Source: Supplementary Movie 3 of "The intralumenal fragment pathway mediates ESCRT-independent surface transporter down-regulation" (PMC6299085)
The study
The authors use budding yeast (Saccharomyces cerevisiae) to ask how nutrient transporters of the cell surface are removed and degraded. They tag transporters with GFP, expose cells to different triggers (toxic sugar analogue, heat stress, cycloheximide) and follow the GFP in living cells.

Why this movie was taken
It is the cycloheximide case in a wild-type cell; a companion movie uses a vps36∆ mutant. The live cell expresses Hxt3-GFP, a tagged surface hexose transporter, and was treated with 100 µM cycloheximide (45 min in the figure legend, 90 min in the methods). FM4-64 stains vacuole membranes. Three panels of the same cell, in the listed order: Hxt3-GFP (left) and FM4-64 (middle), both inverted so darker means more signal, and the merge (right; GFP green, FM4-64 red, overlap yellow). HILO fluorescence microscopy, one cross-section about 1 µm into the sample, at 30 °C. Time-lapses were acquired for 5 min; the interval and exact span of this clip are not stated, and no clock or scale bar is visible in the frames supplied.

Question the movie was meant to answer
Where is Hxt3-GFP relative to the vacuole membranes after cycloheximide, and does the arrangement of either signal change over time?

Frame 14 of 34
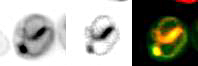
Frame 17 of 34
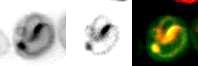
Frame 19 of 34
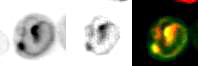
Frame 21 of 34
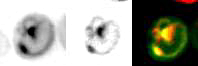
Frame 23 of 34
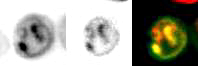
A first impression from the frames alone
Repeated two-lobe shape ends in two compact round bodies. Frames: two lobes appear briefly in the boundary (11), the extended arm looks beaded (23), two lobes joined by a neck recur (25-32), and two round bodies remain (33-34). Inference: the sheet may curl into a tube or cup that pearls and divides inside the lumen, either by edge tension or with help from a scission factor. A single disc-to-vesicle event would not predict this repeated necking. Folds of one sheet joined out of plane remain possible.

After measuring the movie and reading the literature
Vacuole fusion leftover looks like two blobs
In one yeast cell, the transporter-rich membrane inside a fusing vacuole draws out into two lobes and looks like two blobs in the last two frames, but the movie cannot show whether it was cut in two, came from two contacts, or is one curved sheet seen in thin section.

The key test could not be made: with one optical section and two final frames, whether the bodies are separate objects is untested. The claim rests on 1 cell; 0 of 4 companion movies end the same way.

When yeast vacuoles fuse around the rim of their contact, the membrane between them is released inside as an intralumenal fragment. The first reader saw this Hxt3-GFP-rich membrane neck repeatedly and end as two round bodies, and suggested curling, pearling or scission.

What is seen: from frame 23 the GFP object has two lobes. Their spacing grows from about 8 to 12-17 pixels and the relative dip from about 0.2 to 0.6-0.8. Two bodies are present in GFP and FM4-64 in frame 34. "Repeated" is weaker: frame 11 has a shallow dip in nearly saturated pixels, followed by single peaks in 13-21.

What is not settled: GFP between the bodies stays above the lumen, but blur of two blobs explains nearly all of it, and the same fit also describes frames where the lobes are joined. FM4-64 draws a V beside the bodies in 30-32, which favours a curved sheet or a further compartment; the arms disappear in 33-34, which counts against a sheet still in view. Haze next to the lobes in 25-29 clears by 31, and the upper body dims and recovers, both suggesting movement in depth. At least three vacuoles meet at a Y junction in frames 1-6, so two fragments could come from two boundaries. Cause and mechanism, including edge tension or a scission factor, are untested.

Other movies: heat-stress wild type has one distinct two-lobed image, without the strong second lobe soon after. The vps36∆ movies keep bars, in Movie 5 mainly in FM4-64. The 2-deoxyglucose movie is ambiguous. With one cell per condition, no difference can be assigned to trigger or genotype.

The source prints both bodies in Fig. 4e, arrowhead at one, and describes ILF formation; passages read do not discuss two products. Figures 2-7 were viewed. The nearest opened paper, PMC9584418, covers ILF formation with other cargo. What remains is a shape sequence in one cell.

My estimate: one curved fragment in section 42%, division 27%, several boundaries 25%, separate punctum 6%. A fast z-stack with longer recording would decide.

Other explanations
1. One ILF necks and divides: about 27%. For: lobes tracked from 23, deepening dip, two spots in both channels in 34, arms gone by 33. Against: two frames only, 1 cell, 0 of 4 other movies, clipping and focus change, arms beside the bodies in 30-32. A scission factor, edge tension and pearling are all untested.
2. Two fragments from more than one boundary: about 25%. For: at least three docked vacuoles meet at a Y junction in frames 1-6; the FM V around a dark wedge in 30-32 disappears at 33, as if a further compartment opened then. Against: both lobes belong to one GFP object in 23-30; the small right vacuole is already lost by frame 7.
3. A separate punctum entering the plane: about 6%. For: lower body is GFP-rich and FM-poor, and the edge punctum dims (5621 to 3210) as it brightens. Against: lower body is followed from the sheet end while the punctum stays at the edge.
Pure noise or compression is unlikely: the lobes persist 12 frames; FM4-64 shows counterparts.

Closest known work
Nearest opened paper: PMC9584418 (passages), same group: transporters internalized on ILFs formed when vacuoles fuse at the vertex ring; some fusions give no visible ILF. Same: live HILO events, including cycloheximide. Differs: other cargo, ESCRT mutants; no ILF division in passages read. Left as new: only the two-lobe to two-body shape sequence in one cell.
PMC6299085 (source, passages opened): prints the two bodies in Fig. 4e, does not discuss them in passages read.
PMC4929563 (passages opened): hits concern vacuole fragmentation, not lumenal fragments.
PMC5805771 (abstract only): invaginations and vesicle-like forms in heat-stressed yeast; a different process.
The 2002 vertex-ring and 2017 ILF papers are cited by the source and rebuttal but were not opened.

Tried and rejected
Raised GFP between the bodies as proof of a bridge: rejected, blur accounts for most of it. Two-blob fit as proof of separation: rejected, it fits joined frames equally well. Brightness conservation as a test of division: unusable, clipping and focus change. Drift or spliced frames: rejected. Frame 11 as the start of the same lobes: rejected, single peak in 13-21. Movie 2 as a multi-frame reversal: reduced to one distinct image. Peak detector on Movie 4: close peaks on an intact bar give dips 0.04-0.12, but widely spaced peaks, probably other structures, give large values, so a weak control.

